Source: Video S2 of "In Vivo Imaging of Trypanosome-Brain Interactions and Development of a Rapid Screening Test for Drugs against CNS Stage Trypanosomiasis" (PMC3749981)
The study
The authors infect mice with Trypanosoma brucei brucei, the GVR35 strain used to model the brain stage of sleeping sickness. They follow the parasites by whole-animal bioluminescence imaging and by multi-photon microscopy in the living brain, with and without drug treatment.

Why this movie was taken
It is part of the multi-photon description of parasites at the brain surface. An anaesthetised adult female CD-1 mouse was imaged through the thinned parietal skull, 13 days after infection with GVR35 parasites expressing mCherry; no drug treatment is mentioned. Red: mCherry trypanosomes. Green: collagen fibres of the dura, seen by second harmonic generation; the matching figure legend says blood also appears green. The view is in the superficial meninges. Single panel, 29 frames, printed clock 0 to 10.99 s (about 0.4 s per frame); the caption calls playback approximately real time. Frame width 424 µm; scale bar 80 µm.

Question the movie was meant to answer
Are trypanosomes present in the superficial meninges at this time, where do they lie relative to blood vessels, and do they move?

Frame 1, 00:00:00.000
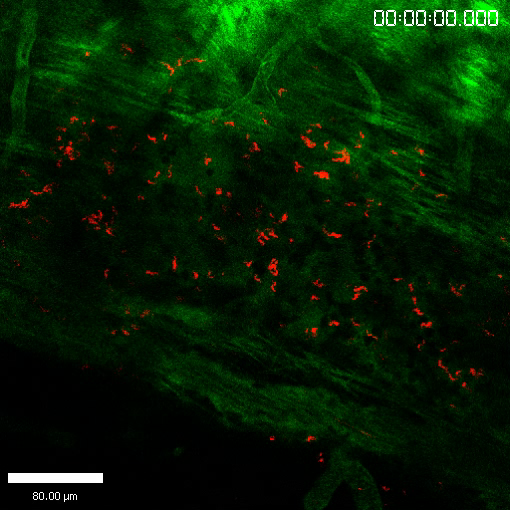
The system is the outer covering of a living mouse brain, invaded by *Trypanosoma brucei*. The dura is a collagen-rich membrane whose vessels include fenestrated ones without the tight barrier of brain capillaries (PMC8281977), which probably makes the meninges an accessible niche. The trypanosome lives outside host cells: a slender body, roughly 20 µm long, driven by an attached flagellum whose beating bends the whole cell. In related infections with this strain, parasites outside vessels were usually seen in the meninges from about day 11 (PMC4400075). The recording asks whether parasites at day 13 have left the blood here, and whether they swim.

The tissue is already heavily colonised. Scores of mCherry-positive parasites, single or in small clusters, occupy the collagen-poor area between bands of dural fibres. Most lie outside the recognisable narrow, branching vessels, which suggests that they have entered the tissue; one small signal overlies the right limb of the forked vessel. However, blood also contributes to the collagen channel, so this broad, dim area could instead include a wide, shallow vessel. Carriage in flowing blood would sweep parasites along together, whereas swimming in tissue would give independent movements.

Many parasites look kinked or broken into short pieces, consistent with bodies bending while the laser scans them, though bodies crossing the thin optical plane would look similar. One frame cannot establish motility.

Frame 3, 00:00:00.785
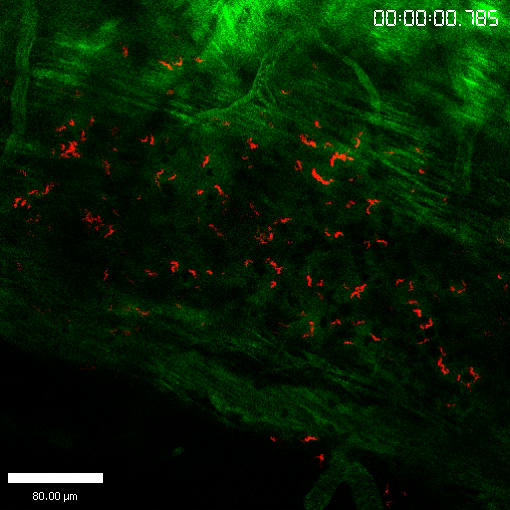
The trypanosomes are alive and actively bending, and over these 0.8 s most writhe close to where they started. Just below the upper collagen bands, one compact body, a single parasite or two overlapping, opens into a smooth arc about 20 µm long, while the cluster beside it rearranges. Neighbours bend in different directions while the vessels and collagen fibres keep their lateral positions, so sideways tissue pulsation cannot explain the changes. The force probably comes from dynein motors sliding the flagellum's microtubules, which throws the attached body into waves. In culture the flagellum beats at about 18 Hz (PMC3499580), much faster than this frame rate, so successive shapes are only samples of the motion.

The forked vessel behaves differently. The signal over its right limb is gone after one frame, and another appears between its limbs for one frame only, as expected if flowing blood carries parasites through.

The parasites in the dim area share no downstream drift, which weakens the idea that it is a briskly flowing vessel and favours parasites in tissue; slow or stagnant blood remains possible. Whether they are held by the matrix or simply swimming slowly needs longer tracking: at published speeds, even free swimmers would often cover less than a body length here.

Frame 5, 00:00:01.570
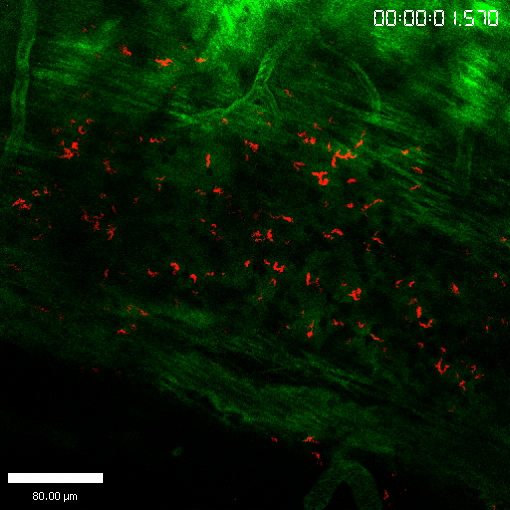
The trypanosomes keep flexing without getting far: their flagella are bending their bodies, but over this interval most make little net progress. The body that had opened into an arc below the collagen band shortens and kinks, then folds into a compact hook at almost the same spot. The cluster above it also changes outline without dispersing. Such bending in place could mean that matrix or neighbouring cells obstruct them, or that the beat often reverses, which in culture makes cells tumble and in artificial collagen networks lets them back out (PMC3499580). These frames cannot separate the two.

Several short parasites now stand out among the dural fibres to the right of this cluster, so parasites are probably threaded into or lying against the collagen.

The tissue also moves slightly in depth. The vessel above these fibres looked filled and now shows mainly a thin edge, without shifting sideways, probably because breathing or pulse moved it through the focal plane. Parasites that appear or vanish may therefore have crossed that plane passively, but a shared shift cannot explain neighbours refolding differently.

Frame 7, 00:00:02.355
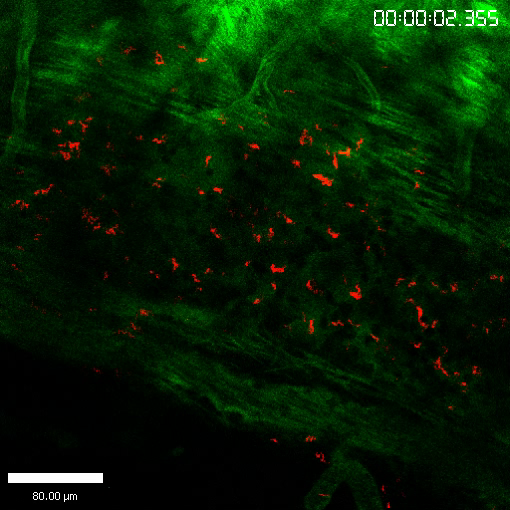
The trypanosomes keep beating without dispersing, so their flagellar work is mostly going into reshaping the body rather than travel. The hooked body below the collagen band collapses into a compact mass, then extends again as a blunt wedge, all within about a body length of where it began. To its upper left, a compact parasite or pair spreads into an open loop. Among the dural fibres to the right, two short parasites keep their places while others fade, so some are probably held or slowed there and others have probably left the focal plane.

A thin mCherry streak now lies over the left limb of the forked vessel, after one-frame signals elsewhere in the same vessel at 0 and 0.39 s. It is probably another bloodstream parasite caught in passing, since flow would carry it through within a frame or so, although a parasite lying just above or below the vessel would look the same. If it is inside, its brief appearance contrasts with the parasites that linger outside recognisable vessels.

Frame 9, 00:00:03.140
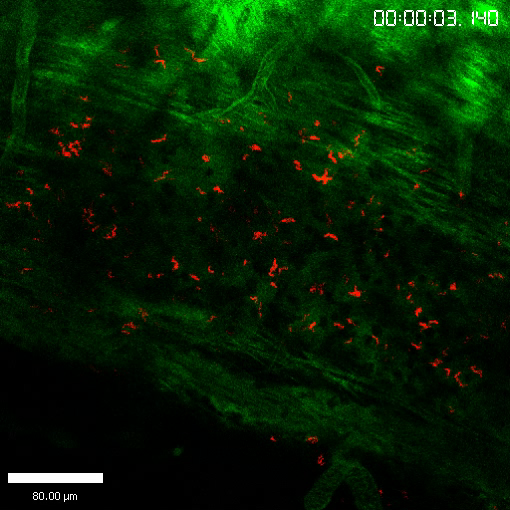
The trypanosomes go on reshaping faster than they travel, and one of these shapes changes how the brightest group should be read. The wedge below the collagen band curls a ring at one end, then opens into a branched, three-armed figure. A trypanosome has one unbranched body, so this is probably two or more parasites overlapping or entangled, or one caught dividing. Some of its folding may therefore be parasites sliding past one another.

Bending is clearer higher up among the dural fibres, where two compact parasites stretch into thin, angled lines without leaving their places. Beside the small curved vessel, a parasite comes into view and stays while changing shape, lingering as tissue parasites do.

By contrast, the streak over the forked vessel is gone by the next frame, like the earlier signals there. A parasite leaving the focal plane would vanish just as abruptly, but the repeated loss within one frame, while parasites just outside the vessel stay, favours carriage by blood.

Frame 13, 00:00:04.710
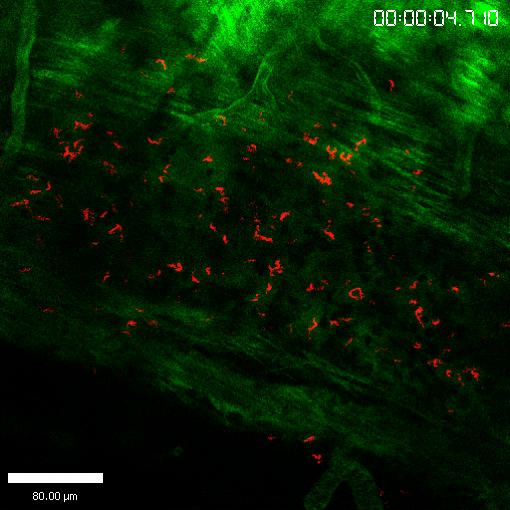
The brightest group below the collagen band now proves to be at least two trypanosomes working independently. The three-armed figure separates into two bodies within about 0.4 s; these then press together into a U and close up again within about a body length. Two overlapping or entangled parasites explain this better than one cell, although the late stage of a division is not excluded.

Elsewhere, a compact parasite opens into a closed ring, so its flagellar bending has probably brought its ends together; two overlapping bodies could look the same.

One parasite does travel: beside the small curved vessel it holds its place at first, then moves about 17 µm in about 0.8 s while the vessel does not shift sideways. At roughly 20 µm/s it is swimming, so the preceding writhing in place was not permanent restraint.

Blood is probably carrying cells through several vessels. A bright, compact body, about 6 by 11 µm, sits at the end of one arm of the branching vessel; a streak about 18 µm long lies along the axis of the left-hand vessel; and single signals appear in the right limb and then at the top of the forked vessel. Each lasts one frame. Passage through focus is possible for any one of them, but less likely for all.

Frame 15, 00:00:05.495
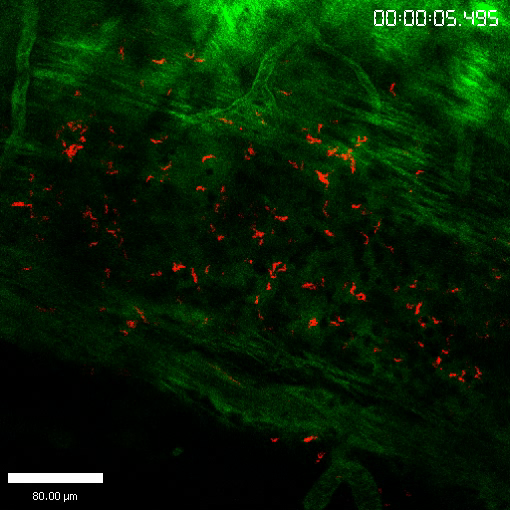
The trypanosomes still spend most of their flagellar work on bending in place. The clearest case is a parasite in the dim area, which goes from a compact body to a tight hook and then a smooth arc without leaving its spot. A round unlabelled gap beside it, probably a host cell, also stays put. Flowing blood would carry such a cell away, so this again favours tissue, or at least no brisk flow.

The closed ring breaks within about 0.4 s and then shows two pieces, so the earlier reading of one looped parasite is weaker; two bodies now fit at least as well. Near the left-hand vessel, a clump spreads into a ring about 25 µm across around a dark space of roughly 15–20 µm. The parasites may be skirting a cell or small structure, though chance grouping would look similar.

The parasites beside the forked vessel hold their places, whereas a thin streak appears within the lower collagen band only in the latest frame: carried in blood, aligned with fibres, or newly in focus.

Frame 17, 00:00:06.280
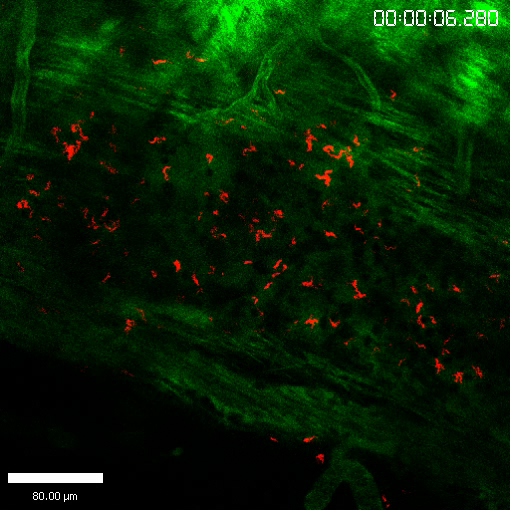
The trypanosomes are still mostly bending where they are, and the group near the left-hand vessel now surrounds its dark space more completely. Its members bend and slide along an almost continuous ring without crossing the middle, which modestly favours an obstacle there, probably a cell or small structure, over chance grouping.

To the right of that group, two short pieces less than 20 µm apart draw together within about 0.4 s and then form one S-shaped body. They may be a single trypanosome whose middle had been out of focus, or two parasites meeting. Near the upper collagen band, the brightest pair again forms a three-armed figure, so the parasites stay entangled or overlapping as they beat. The parasite that ran beside the small curved vessel now creeps on about 5 µm toward the fibre band, so its travel has slowed rather than stopped.

A compact signal appears in the left limb of the forked vessel for one frame, again as blood carriage would give. The lower collagen streak also vanishes within a frame, making a parasite resting along the fibres less likely. But vessels on both sides now show clearer edges around darker lumens, probably a slight shared shift in depth, so for that streak passage through focus remains as plausible as carriage in blood.

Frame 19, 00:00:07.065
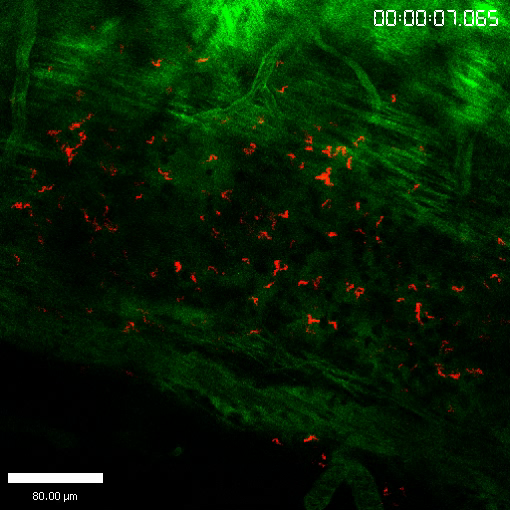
The trypanosomes keep changing shape without dispersing, and their positions now speak more clearly for life outside vessels. Around the forked vessel, several parasites stay beside its limbs for the whole interval, refolding or fragmenting in outline, while no clear mCherry signal crosses its blood-filled lumen. Flow would have cleared free parasites within a frame or two, as it did the brief signals seen in the lumen earlier, so these are probably in the surrounding tissue.

Below the upper collagen band, a linked chain of parasites separates into distinct bodies, yet they remain about a body length apart. Among the fibres to the right, one parasite turns to lie across the collagen, so the bundles are not simply aligning it.

The group near the left-hand vessel reaches its most complete ring and then opens on one side, while the dark space inside stays clear, which again modestly favours an obstacle there.

Vessels that showed dark lumens look filled again, as expected from a reversible depth shift, perhaps breathing. Faint parasites appearing nearby may simply have come into focus.

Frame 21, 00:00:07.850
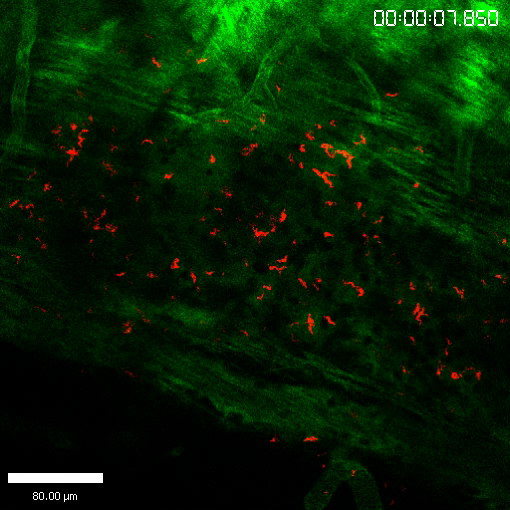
The trypanosomes keep bending in place, and two signals now appear over the forked vessel, where none was clear in the last interval. One is compact, at the top of the right limb, and the other is a faint streak in the left limb. Both are new in the latest frame, so they may be bloodstream parasites caught in passing. However, parasites beside the fork dim at the same moment and the upper vessels thin or fade, so a depth shift could have brought tissue parasites over or under the vessel into focus.

Beside the small curved vessel, a compact parasite opens within about 0.4 s into a bar and then a shallow arc, still close to its place: flagellar bending with little net travel. The bright pair below the collagen band goes from three arms to a hooked arch, then a slanting branched figure, while the chain above it links up again, so that separation did not last. In the dim area, two fragments join into one wavy outline about 20 µm long, as expected of a single trypanosome coming fully into focus.

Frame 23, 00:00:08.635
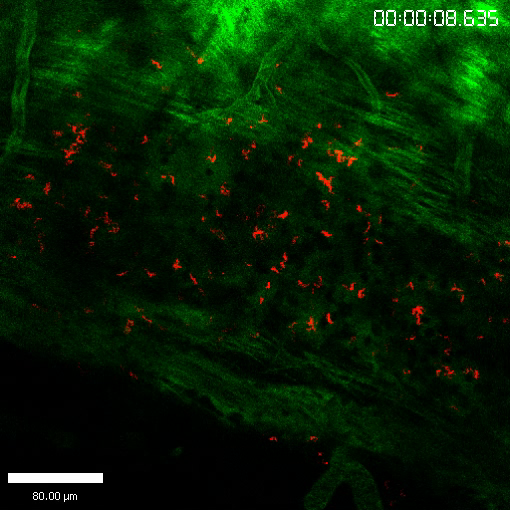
Cells are now probably being carried through the branching vessel as well as the fork. In the middle frame alone, a compact oval mCherry-positive body, about 7 by 11 µm, sits inside the branching vessel at its junction, and 0.4 s later it is gone. It resembles the compact body seen for one frame at the end of an arm of this vessel at 3.5 s. The vessel is sharper and fuller at this moment, so a depth shift contributes, but the vessel looked filled earlier without showing this body, which favours passage in flow. It may be a curled trypanosome, although a leukocyte that is autofluorescent or has taken up parasites would also fit.

Both signals over the forked vessel also vanish within a frame. Parasites beside it fade too, but most recover at the same sites while the signals in the lumen do not return, which favours bloodstream carriage there.

Outside vessels, the trypanosomes still bend in place: the bright pair below the collagen band shortens into hooks, then extends again along a slant. The wavy outline in the dim area splits into two separate pieces, so my reading of it as a single trypanosome is less secure.

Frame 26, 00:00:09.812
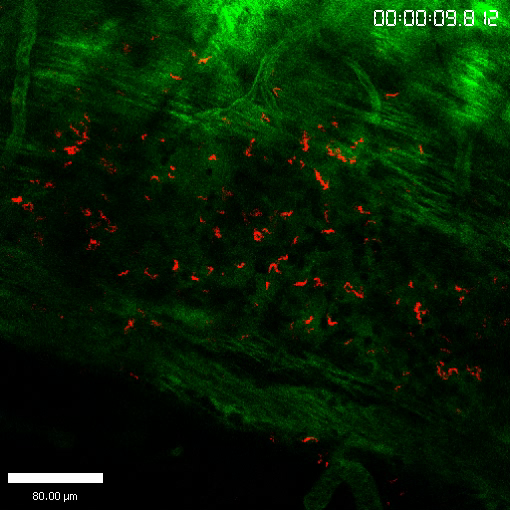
At least one trypanosome is now swimming through the collagen-rich tissue, so dense fibres do not stop every parasite. To the left of the branching vessel, a parasite that had been writhing at one spot travels about 19 µm in 1.2 s, with its slender body lying roughly along its path. It stretches forward, makes its largest step of about 11 µm in 0.4 s, then slows, while a parasite beside it and the vessel stay nearly in place; a tissue shift cannot explain this. The mean speed, about 16 µm/s, is below the maximum of 23 µm/s measured in dilute collagen (PMC3499580) and slow for blood flow. Probably its flagellar waves are pushing against the surrounding fibres or cells, though a gap between bundles may offer an easy path.

Most others still bend locally. Beside the branching vessel, one parasite folds into a narrow V without leaving the vessel's outer side. The bright pair below the collagen band straightens into a single slanting rod about one body length long, as expected if two bodies line up side by side; late division remains possible. No clear mCherry signal lies within the limbs of the forked vessel; a faint streak at its upper edge, beside a resident parasite, lasts one frame and cannot be placed inside or outside.

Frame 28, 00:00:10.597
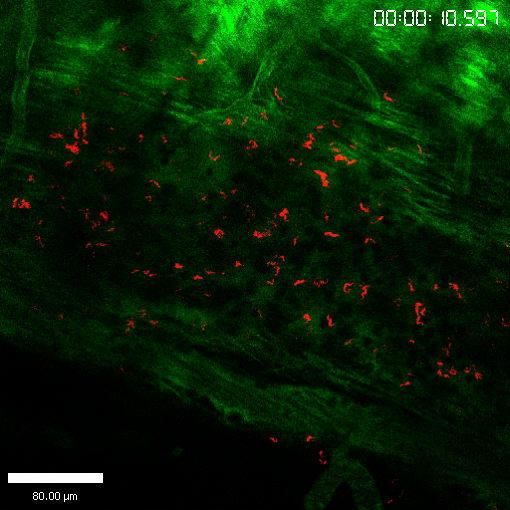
The trypanosome that swam through the collagen-rich tissue has stalled but not clearly stopped. It curls into a smooth arc and slips back slightly, then moves forward again by about 6 µm, for a net gain of only about 4 µm in 0.8 s. Its neighbours left of the branching vessel flex and stay close to where they were. This again suggests short runs alternating with bending in place, either because an obstacle stops the parasite or because its beat changes; the movie cannot say which.

Shape change without travel is clearest beside the branching vessel, where the V-shaped parasite unfolds into a bent rod about 14 µm long, still against the vessel's outer side. The bright pair's rod lasts only briefly, bending into a hooked figure at the same site, with no separation that would support division. In the dim area, a long, looped outline resolves into two hooks about 13 µm apart, so it was probably two neighbouring parasites.

Parasites beside the forked vessel persist while its lumen shows no clear mCherry, consistent with residence in tissue.

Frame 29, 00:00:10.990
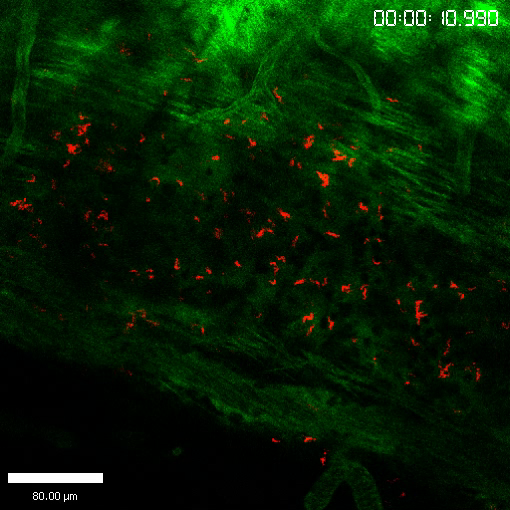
The trypanosomes end the recording as they began it, beating vigorously but mostly staying local. Beside the small curved vessel, a bent parasite straightens into a bar close to its place. At the edge of the fibre-rich region, a slanted one turns nearly upright, with its centre moving only a few micrometres. The bright pair below the collagen band shortens into a wedge, still together, and the elongated group above it draws apart into two pieces, so it probably held at least two parasites. A small hook appears in the dim area; the curved vessel sharpens at the same moment, so it may simply have come into focus. The swimmer left of the branching vessel advances about 6 µm more along its earlier line while dimming, so it is moving again and is probably also leaving the focal plane.

Parasites still line the forked vessel, whose lumen shows no clear mCherry. Over 11 s, then, the movie supports motile trypanosomes mainly in meningeal tissue outside recognisable vessels, with occasional short runs. Carriage in blood is the likeliest source of the one-frame signals in vessels, and how or when parasites left the vessels is not shown.

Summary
*Trypanosoma brucei* lives outside host cells and swims by beating a flagellum attached along its body. In this mouse's meninges, scores of mCherry-positive parasites lie mainly between collagen bands from the first frame. Throughout 0–10.99 s they bend, curl and straighten independently, mostly within about a body length; spots followed for at least 3 s shifted by a median of about 4 µm. The brightest group, below the upper collagen band, separates into at least two bodies at 3.53 s and repeatedly closes up again.

A few parasites travel. One beside the small curved vessel moves about 17 µm in 0.8 s up to 4.71 s, then creeps on another 12 µm by 6.7 s. Another moves about 19 µm in 1.2 s up to 9.81 s, past a nearly stationary neighbour, stalls, and goes forward again by 10.99 s. Flagellar work therefore mostly reshapes bodies, with occasional short runs; obstruction or beat reversal could explain this.

Brief signals over vessels, from 0 to 8.24 s, probably come mainly from blood-borne cells. Vessel edges and filling also vary, so small depth shifts probably make some parasites appear or vanish.

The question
The movie answers the question: clearly for presence and movement, and fairly firmly for position. Every frame shows many parasites in the superficial meninges. Their independent shape changes, already evident by 0.79 s, and the run ending at 9.81 s show active motility.

Most lie outside recognisable vessels. The forked vessel gives the best comparison. At least eight clear signals appear within its lumen (0, 0.39, 2.36, 3.93, 4.32, 5.89 and two at 7.85 s), and none is still there in the next frame. Of the spots just outside its walls, about four in five are still matched nearby one frame later. This is what flowing blood inside and residence in tissue outside would give, and in the study's movie of parasites inside vessels they likewise change position between frames. Other one-frame signals lie in the branching vessel (3.53 and 8.24 s) and along the left-hand vessel (3.93 s). Later work with this strain places such extravascular parasites in the dura, usually from about day 11 (PMC4400075). Without depth sections or a plasma dye here, "over" cannot be separated from "inside" for a single signal, nor unseen slow-flow vessels excluded.

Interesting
1. Some sites keep parasites for all 11 s, including the clump ringing a dark space near the left-hand vessel and those beside the fork. Parasites could be confined, attached or dividing locally. Site occupancy is clear; its cause and whether the same individuals stay are uncertain. Faster volumetric imaging of mixed-colour parasites, with a cell-cycle marker, would distinguish these.

2. Parasites alternate bending in place with short runs, and one run crosses collagen-rich tissue. Matrix gaps may permit travel, or the beat may change direction, as it does in artificial collagen networks (PMC3499580). I am fairly sure of the runs but unsure of the trigger. High-speed imaging of flagella, before and after local collagenase or in gels of defined pore size, would test this.

3. Parasites seem denser in the collagen-poor area, where round dark gaps, probably host cells, also lie. This could reflect easier space, nearby entry sites or host-cell contact. The pattern is visible, but tissue depth may bias it. Three-dimensional density maps with labelled vessels and immune cells would test this.

